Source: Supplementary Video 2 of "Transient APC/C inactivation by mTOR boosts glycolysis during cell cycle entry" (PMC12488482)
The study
The authors starve human MCF-10A breast epithelial cells of mitogens for 48 h to make them quiescent, give growth medium back, and follow the activity of the ubiquitin ligase APC/C and its coactivator CDH1 in single living cells.

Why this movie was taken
It compares reporter behaviour across conditions. Cells express geminin(1-110)–mCherry from a constitutive promoter; active APC/C degrades it, so a brighter nucleus means lower APC/C activity. The mCherry signal is shown in grey; white outlines are nuclear masks made from H2B–Turquoise. Five panels, left to right by label: quiescent; mitogen-stimulated; mitogens plus rapamycin (mTOR inhibitor); mitogens plus ectopic CDH1(T129A), whose residue 129 cannot be phosphorylated; mitogens plus ectopic CDH1(T129D), which mimics phosphorylation there. One frame every 12 min, 10× objective; printed clock 00:00 to 12:00 (h:min). The caption does not say exactly when mitogens were added relative to 00:00. Scale bar 10 µm.

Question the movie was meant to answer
Does the APC/C reporter signal change over time after mitogen stimulation, and does it differ with rapamycin or either CDH1 mutant?

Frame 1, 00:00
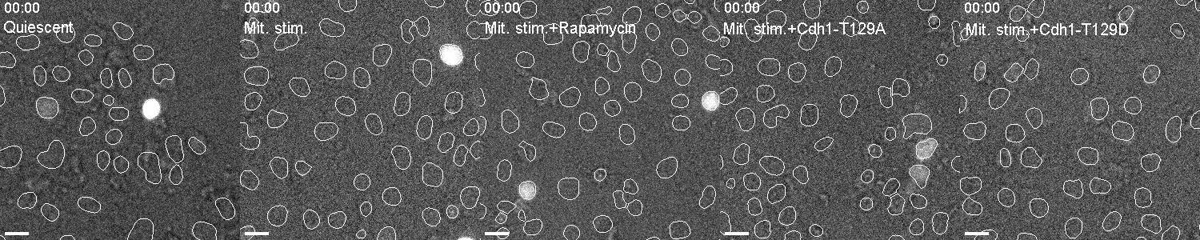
These breast epithelial cells control cell-cycle entry partly through APC/C, a ubiquitin ligase that CDH1 directs to its substrates. In other work, APC/C-CDH1 holds G0 and G1 by destroying proteins such as cyclin A and geminin, and is switched off around S-phase entry by CDK phosphorylation of CDH1 and the inhibitor EMI1. The geminin fragment is made constantly, so its nuclear level reflects the balance between synthesis and APC/C-driven destruction, with some lag while protein accumulates. The experiment asks whether mitogens shift that balance, and whether this needs mTOR signalling or depends on the phosphorylation state of CDH1 T129.

At 00:00 APC/C appears active in nearly every cell: most outlined nuclei are barely distinguishable from background in all five conditions, as expected for a starved population. Low signal alone cannot exclude poor reporter expression in individual cells. A few nuclei have already accumulated geminin-mCherry: one very bright and one dim nucleus among the quiescent cells, one very bright nucleus and another at the lower edge with mitogens alone, two with rapamycin and two moderate ones in T129A. These are probably cells that escaped quiescence or stalled after S-phase entry, and they cannot be credited to any one treatment. No T129D nucleus stands out clearly, so the phosphomimic has not visibly raised the reporter at this point.

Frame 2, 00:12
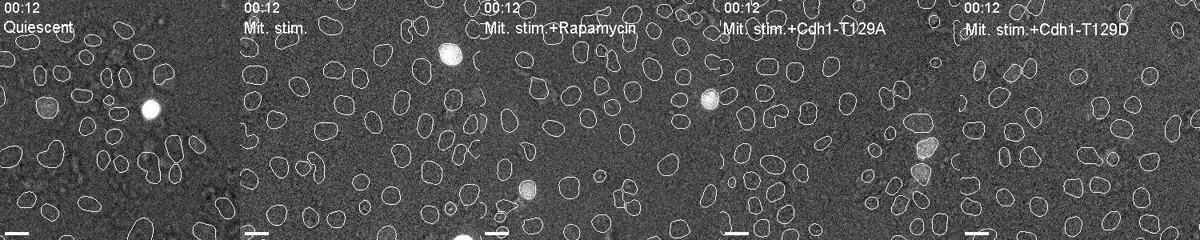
APC/C activity shows no clear change over these 12 minutes: nearly all nuclei in all five conditions still hold geminin-mCherry close to background, so destruction still appears to keep pace with synthesis. That includes the T129D cells, where the faint differences between nuclei are no larger than the noise. A short interval is a weak test, because even if APC/C lost activity now, the reporter would need time to be made, fold and accumulate before a nucleus brightened.

The few geminin-positive cells keep their signal, which fits APC/C staying low in them. One bright rapamycin nucleus looks somewhat dimmer, but the background falls by about a tenth in all five fields over the same step, so a change in illumination is enough to explain it and renewed degradation need not be invoked.

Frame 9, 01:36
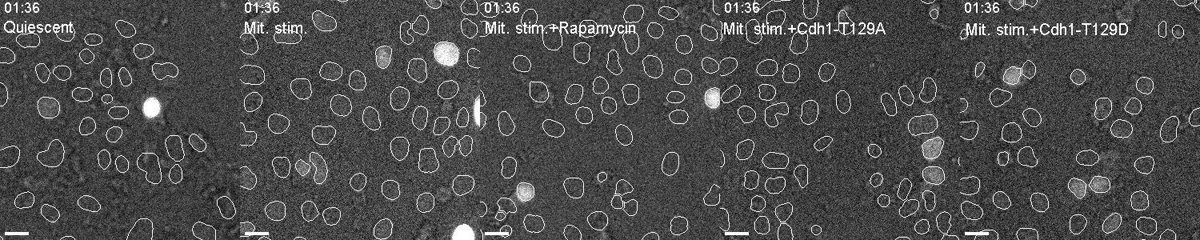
APC/C activity is probably falling in a few mitogen-treated cells, so constantly made geminin-mCherry is outpacing its destruction. With mitogens alone, one nucleus near background at 00:12 rises steadily from about 00:48 and is distinct by 01:36; an adjacent pair elsewhere brightens faintly. In T129D, one nucleus and a neighbouring pair become clearly positive. This gradual rise over successive frames fits protein accumulating after degradation slows. The very bright nucleus at the edge of the mitogen-only field is different: it enters view already bright.

No comparable new positives appear in quiescent, rapamycin or T129A cells, whose existing positives persist. That is the pattern expected if mTOR signalling and T129 phosphorylation restrain APC/C-CDH1, but a handful of cells cannot establish it. Most stimulated nuclei remain dark, so the response is not synchronous, and these early risers could be cells that were not deeply quiescent.

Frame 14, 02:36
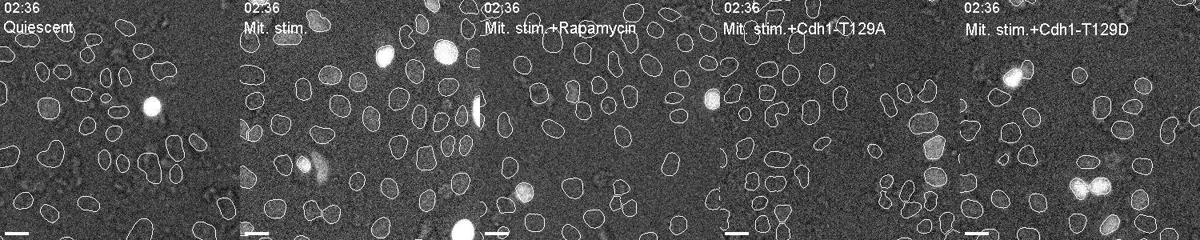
APC/C now appears strongly reduced in the cells that began rising earlier: they keep accumulating geminin-mCherry through the hour, with no sign that destruction resumes. With mitogens alone, the early riser goes from moderate to very bright, and the rounder cell of the adjacent pair climbs well ahead of its elongated neighbour. A second, larger group is also starting to brighten faintly, bringing about a third of mitogen-only nuclei above background. In T129D, the first positive and the neighbouring pair brighten strongly, and a fourth, faint at 01:36, becomes distinct. The pair rises almost in step; they may be sisters sharing a cell-cycle history.

Quiescent and T129A cells show no comparable climb. Two rapamycin nuclei that were dark at 01:36 now gain reporter, one of them as much as the second mitogen-only group, so mTOR inhibition does not block every cell. Older positives in these fields hold roughly steady or rise a little, though saturation could hide a rise in the brightest quiescent nucleus. Most mitogen-only and T129D nuclei are still near background, so T129D alone does not quickly silence APC/C everywhere. Its risers could also be using the usual CDK and EMI1 shut-off at S-phase entry, which this reporter cannot distinguish.

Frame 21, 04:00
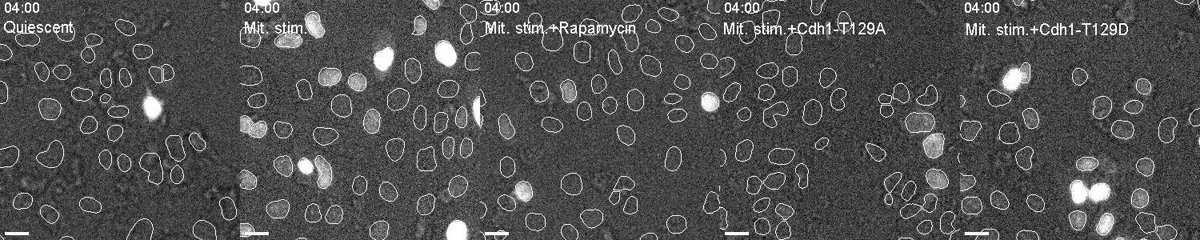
APC/C activity now appears to be falling across much of the stimulated population. By 03:12-04:00 about half of mitogen-only nuclei, including two neighbours and others that were only faint at 02:36, hold geminin-mCherry above background. They remain far dimmer than the early risers, as expected if degradation slowed recently or only partly. In T129D the nucleus above the bright pair climbs steadily, the fourth riser is now very bright, and more than half of all nuclei show a faint gain. So broad a shift makes a few poorly arrested cells an incomplete explanation.

Most rapamycin and T129A cells stay dark, but two rapamycin nuclei have risen as far as the second mitogen-only group. Both old T129A positives brighten slightly and the larger nucleus above them begins to rise from near background, so any restraint is not absolute.

The bright quiescent cell probably enters mitosis. At 03:12 its reporter suddenly fills the whole spread cell, as when the nuclear envelope breaks down, and over the next hour the cell draws in to a compact round body, trailing thin processes. Rounding explains this better than a healed leak in the envelope. The reporter is not lost, so APC/C is still held off, probably by the spindle checkpoint.

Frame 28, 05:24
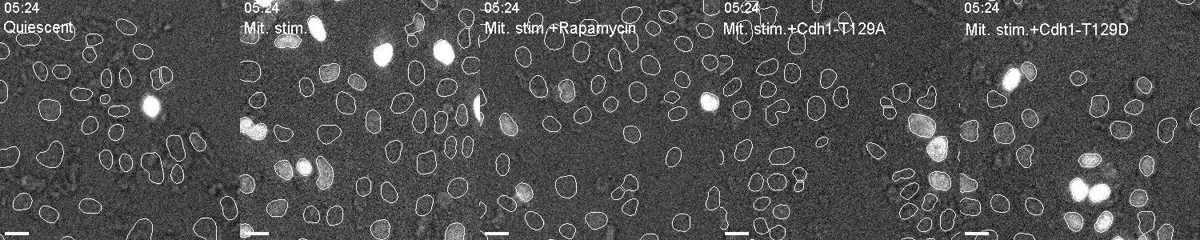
APC/C appears to regain activity in many stimulated cells, so its inactivation is not yet a one-way commitment. With mitogens alone, the two neighbours and a third cell from the later group lose geminin-mCherry gradually from about 04:24-04:48, without dividing, while a very bright cell close by holds its signal. That contrast makes bleaching or a field-wide focus change unlikely. The elongated member of the adjacent pair also fades, its rounder partner only slightly, and a very bright cell at the lower edge drops to moderate by 05:24. Because synthesis is constitutive, renewed degradation is the simplest explanation. Other cells, including a pair at the left edge, keep gaining reporter.

In T129D, the fourth riser stops rising while the nucleus above the bright pair and another below it brighten; more than half of T129D nuclei remain faintly raised. With rapamycin, one original positive and one of the two new risers fade while the other riser climbs, so rise and fall are not specific to one condition. T129A positives now brighten clearly, including the nucleus that was dark at the start. The quiescent mitotic cell stays round and bright, so APC/C there is still restrained, while the dim quiescent positive has faded slowly since 00:00. The second-group rise now looks transient, perhaps before stable EMI1-dependent shut-off.

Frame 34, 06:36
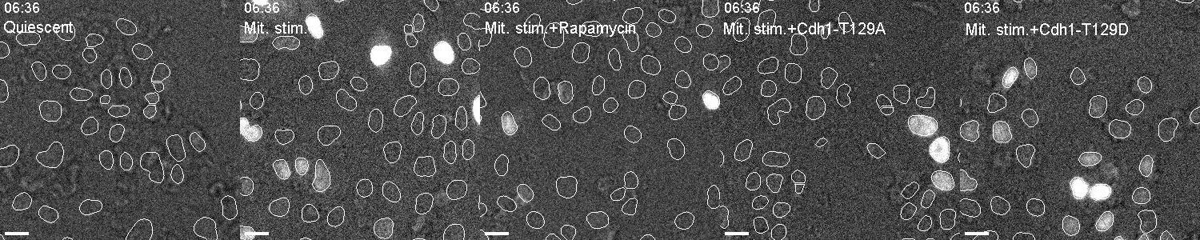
APC/C switches on in the bright quiescent cell as it divides. At 05:48 its H2B mask lies on either side of the dimming geminin-mCherry, consistent with separating chromosomes, and by 06:00 two small daughter nuclei sit apart, nearly emptied of reporter. This collapse within about 12 minutes fits mitotic APC/C activation; CDH1 normally then sustains degradation into G1, and the daughters stay low to 06:36. This cell had escaped arrest, so stalling no longer explains its signal. Counted from the spread at 03:12, it spent about 2.6 h in mitosis, which points to a spindle checkpoint that was slow to be satisfied.

That abrupt drop contrasts with the slow, division-free loss in other conditions. With mitogens alone, most second-group nuclei return toward background and the rounder cell of the pair fades further, while the very bright cells hold. In T129D, the nucleus above the bright pair and those below it now also dim, as does another early positive, but the pair stays bright and a nucleus in another part of the field rises from near background, so APC/C is being regained and lost cell by cell. All three T129A positives keep brightening. With rapamycin, one of the new risers brightens while the other and one original positive fade further, so neither condition blocks accumulation in every cell.

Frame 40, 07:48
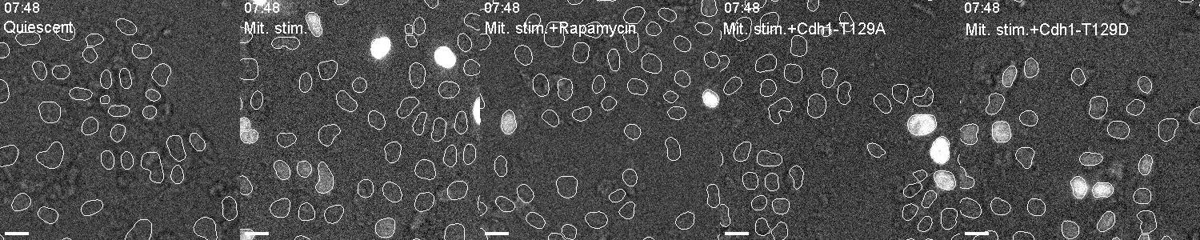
APC/C is now probably regaining activity even in cells that had accumulated a lot of geminin-mCherry. With mitogens alone, one very bright cell at the upper edge fades steadily to moderate by 07:48 without dividing. The left-edge pair and the remaining second-group cells also lose reporter. Two very bright cells nearby stay bright, arguing against bleaching; they may have reached stable EMI1-backed shut-off, though display saturation could hide modest loss.

In T129D, the bright pair, which had held until about 07:12, dims almost in step, supporting a shared history. Other positives fade too, but the nucleus that began rising around 05:00 brightens further, so degradation is restarting cell by cell. The phosphomimic therefore does not lock APC/C off.

All three T129A positives stay bright and gain reporter. Two were already positive at 00:00 and may be cycling cells in S or G2, where CDK and EMI1 could restrain APC/C-CDH1 without T129 phosphorylation; the third rose from near background during the movie, so it has lost APC/C activity despite the treatment. With rapamycin, one original positive has now faded almost completely, while the other and one new riser persist. Quiescent cells remain dark.

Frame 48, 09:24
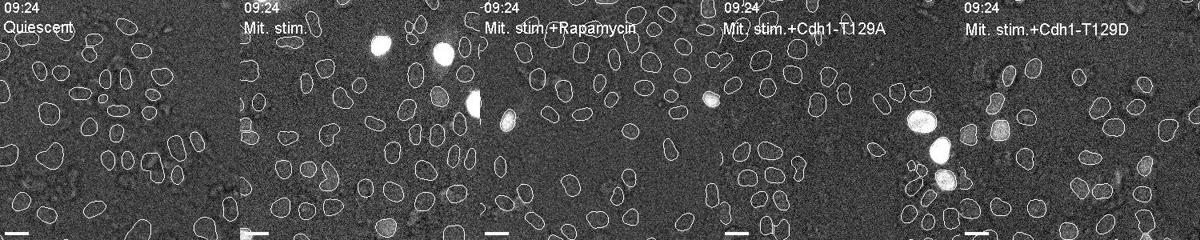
APC/C activity has probably returned almost fully in the T129D pair: both nuclei lose geminin-mCherry together, mostly by about 09:00, then tail toward background. Neither divides, so mitotic exit does not explain the loss. A phosphomimic at one site evidently does not prevent degradation from resuming; endogenous CDH1, if still present, could also drive it. Another T129D nucleus holds its reporter throughout, a nearby one gains some, and over half of T129D nuclei keep a faint excess over background, so reactivation may be incomplete there.

With mitogens alone, most of the second group is now near background, completing a transient rise and fall. The very bright cell at the field edge probably enters mitosis: at 09:00 its reporter spreads through the cell, as at nuclear-envelope breakdown, and by 09:24 the cell has rounded with its reporter intact, so APC/C is still restrained. Two other very bright cells stay bright, probably committed to S/G2, although saturation could mask change. One nucleus beneath them gains faint reporter, so new inactivation may still begin.

The rapamycin positives diverge: the one that rose after stimulation brightens, while the remaining original one starts to dim late without visible division. The T129A trio stays bright, with a slight gain in the lowest cell, and quiescent cells stay dark.

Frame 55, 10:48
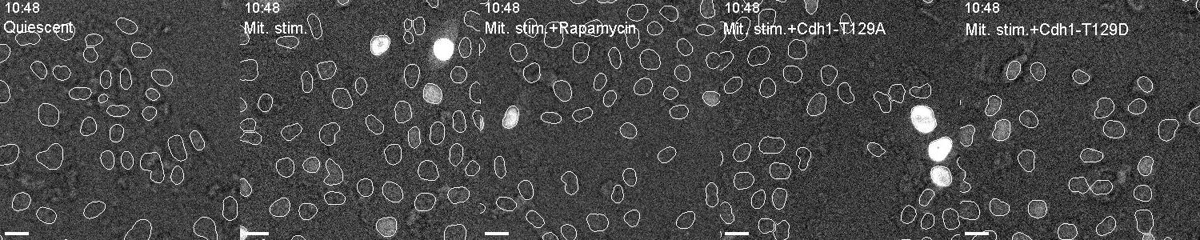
APC/C switches on sharply in the mitotic mitogen-stimulated cell at the field edge. It is still full of geminin-mCherry at 09:36, but by 09:48 two small, nearly dark nuclei occupy its place and stay dark to 10:48. The edge hides part of the event, but this matches the mitotic collapse in the quiescent field, with CDH1 normally sustaining degradation in the daughters. From reporter spread at 09:00 to daughters takes only about 48 min, against about 2.6 h in the starved cell, so that earlier mitosis was unusually slow for this movie.

A second very bright cell loses reporter gradually from about 10:24, without dividing. It had seemed committed to S/G2, so that reading now looks doubtful; saturation may have hidden an earlier start. Its bright neighbour holds, while the nucleus beneath that neighbour gains reporter steadily and another nearby begins to, supporting fresh APC/C inactivation.

The last original rapamycin positive falls to about a third of its signal, while the one that rose after stimulation persists. In T129A, the lowest trio member brightens and a previously dark nucleus at the upper edge starts to rise, so APC/C is restrained in a few cells there. In T129D, the main remaining positive dims while another nucleus begins to rise. Quiescent cells remain dark.

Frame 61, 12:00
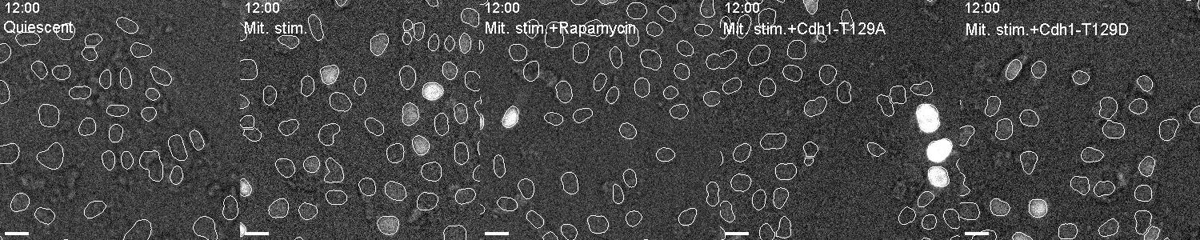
APC/C stays low in the brightest mitogen-stimulated cell until it divides, confirming that this cell had committed to S/G2. Its geminin-mCherry spreads beyond the nucleus at 11:00, probably as the nuclear envelope breaks down, and the cell is round by 11:24. The reporter persists through 11:36, then two small, nearly dark daughter nuclei appear at 11:48. That delay, again about 48 min, fits the spindle checkpoint restraining APC/C until anaphase, when CDC20 normally activates it before CDH1 takes over.

Its former bright neighbour instead keeps fading without dividing, so APC/C reactivation there seems sustained. The nucleus beneath the dividing cell becomes very bright, and several others gain reporter. Two of these had already risen and fallen: one of the two neighbours that peaked near 04:00 and emptied by 06:36, and a cell at the left edge. The same cell can therefore lose APC/C activity, regain it and lose it again before any division.

One T129D nucleus brightens strongly and the first T129D riser regains a little, while most T129D nuclei stay faintly raised. The last original rapamycin positive reaches background; the one that rose after stimulation stays bright. The T129A trio stays bright and the upper-edge nucleus keeps rising, but most neighbours remain dark, as do quiescent cells. Over 12 hours, new rises were commonest with mitogens alone and T129D, consistent with mTOR- and T129-dependent restraint of APC/C-CDH1, but not proof from these small fields.

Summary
APC/C-CDH1 holds starved breast epithelial cells in G0/G1 by destroying its substrates. Because geminin-mCherry is made constantly, a bright nucleus means destruction has fallen behind synthesis. At 00:00 APC/C appeared active in nearly all cells, apart from a few already positive nuclei.

After stimulation APC/C was lost in two waves. With mitogens alone, single cells rose from about 00:48, and by 03:12 about half of nuclei (16 of 33) held some reporter. Most then lost it without dividing (04:24-09:24), and fresh rises began from about 09:00, some in cells that had already risen and fallen. In T129D a similar first wave left over half of nuclei faintly raised to 12:00, although its brightest cells, including the pair, lost their reporter. Rapamycin and T129A cells mostly stayed dark: two rapamycin nuclei rose, one transiently, and two T129A nuclei rose from near background.

Division looked different. Reporter first filled the cell, then collapsed within about one frame: after about 2.6 h in a quiescent-field cell (03:12-05:48), but after about 48 min in two mitogen-only cells (09:00-09:48, 11:00-11:48). This fits mitotic APC/C activation at anaphase.

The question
Yes, within these fields. The reporter changes after stimulation: it rises in about half of mitogen-only nuclei by 03:12, falls back by 09:24 and rises again in some by 12:00 (02:36, 05:24, 12:00). T129D shows the first rise too, with a faint gain that lasts. The quiescent field gains no new positives, and rapamycin and T129A gain few. This direction fits mTOR signalling and CDH1 T129 phosphorylation lowering APC/C activity. The paper's companion movies show the same two waves: one cell whose stimulation starts the clock has a small rise near 5 h and a lasting one from about 11 h, so mitogens were probably added close to 00:00 here.

It is not proof. Each condition is one small field, some cells were positive at 00:00, bright nuclei saturate, and mutant expression is not shown. T129A's brightest nuclei at 12:00 run against a simple reading. The movie cannot show that mTOR phosphorylates T129.

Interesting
1. One mitogen-only cell brightens to 04:00, empties by 06:36 and brightens again by 12:00 without dividing. Other work treats APC/C inactivation as the commitment point, made irreversible by EMI1 (PMC7576148); the first, partial loss here may come before that lock. In the companion movie with a phosphatase inhibitor, positive nuclei keep increasing instead of falling, so dephosphorylation, perhaps of CDH1, may restore APC/C. The two rises are clear; the cause is a guess. Test with a degradation-resistant geminin control, CDK2 and S-phase reporters, phosphatase depletion in T129D cells and EMI1 depletion.

2. Three adjacent T129A cells brighten without dividing (00:00-12:00); two were positive at the start and one rose from near background. They may be slow or arrested in S/G2, with APC/C restrained independently of T129, or may express little mutant. Certain of the gain, unsure of the cause. Test by tagging the mutant and measuring DNA content, EMI1 and damage markers.

3. The dividing cell in the quiescent field spends about three times longer in mitosis than the two mitogen-only cells, and its daughters stay dark from 06:00 to 12:00. In other cells, mitosis beyond a time threshold triggers p53-dependent G1 arrest of the daughters (PMC11466822), so starvation may slow mitosis and favour arrest. The long mitosis is likely; its cause and the daughters' fate are guesses from one cell. Test with chromosome and spindle markers, p21 and CDK2 reporters, 53BP1 loss, then restimulation.

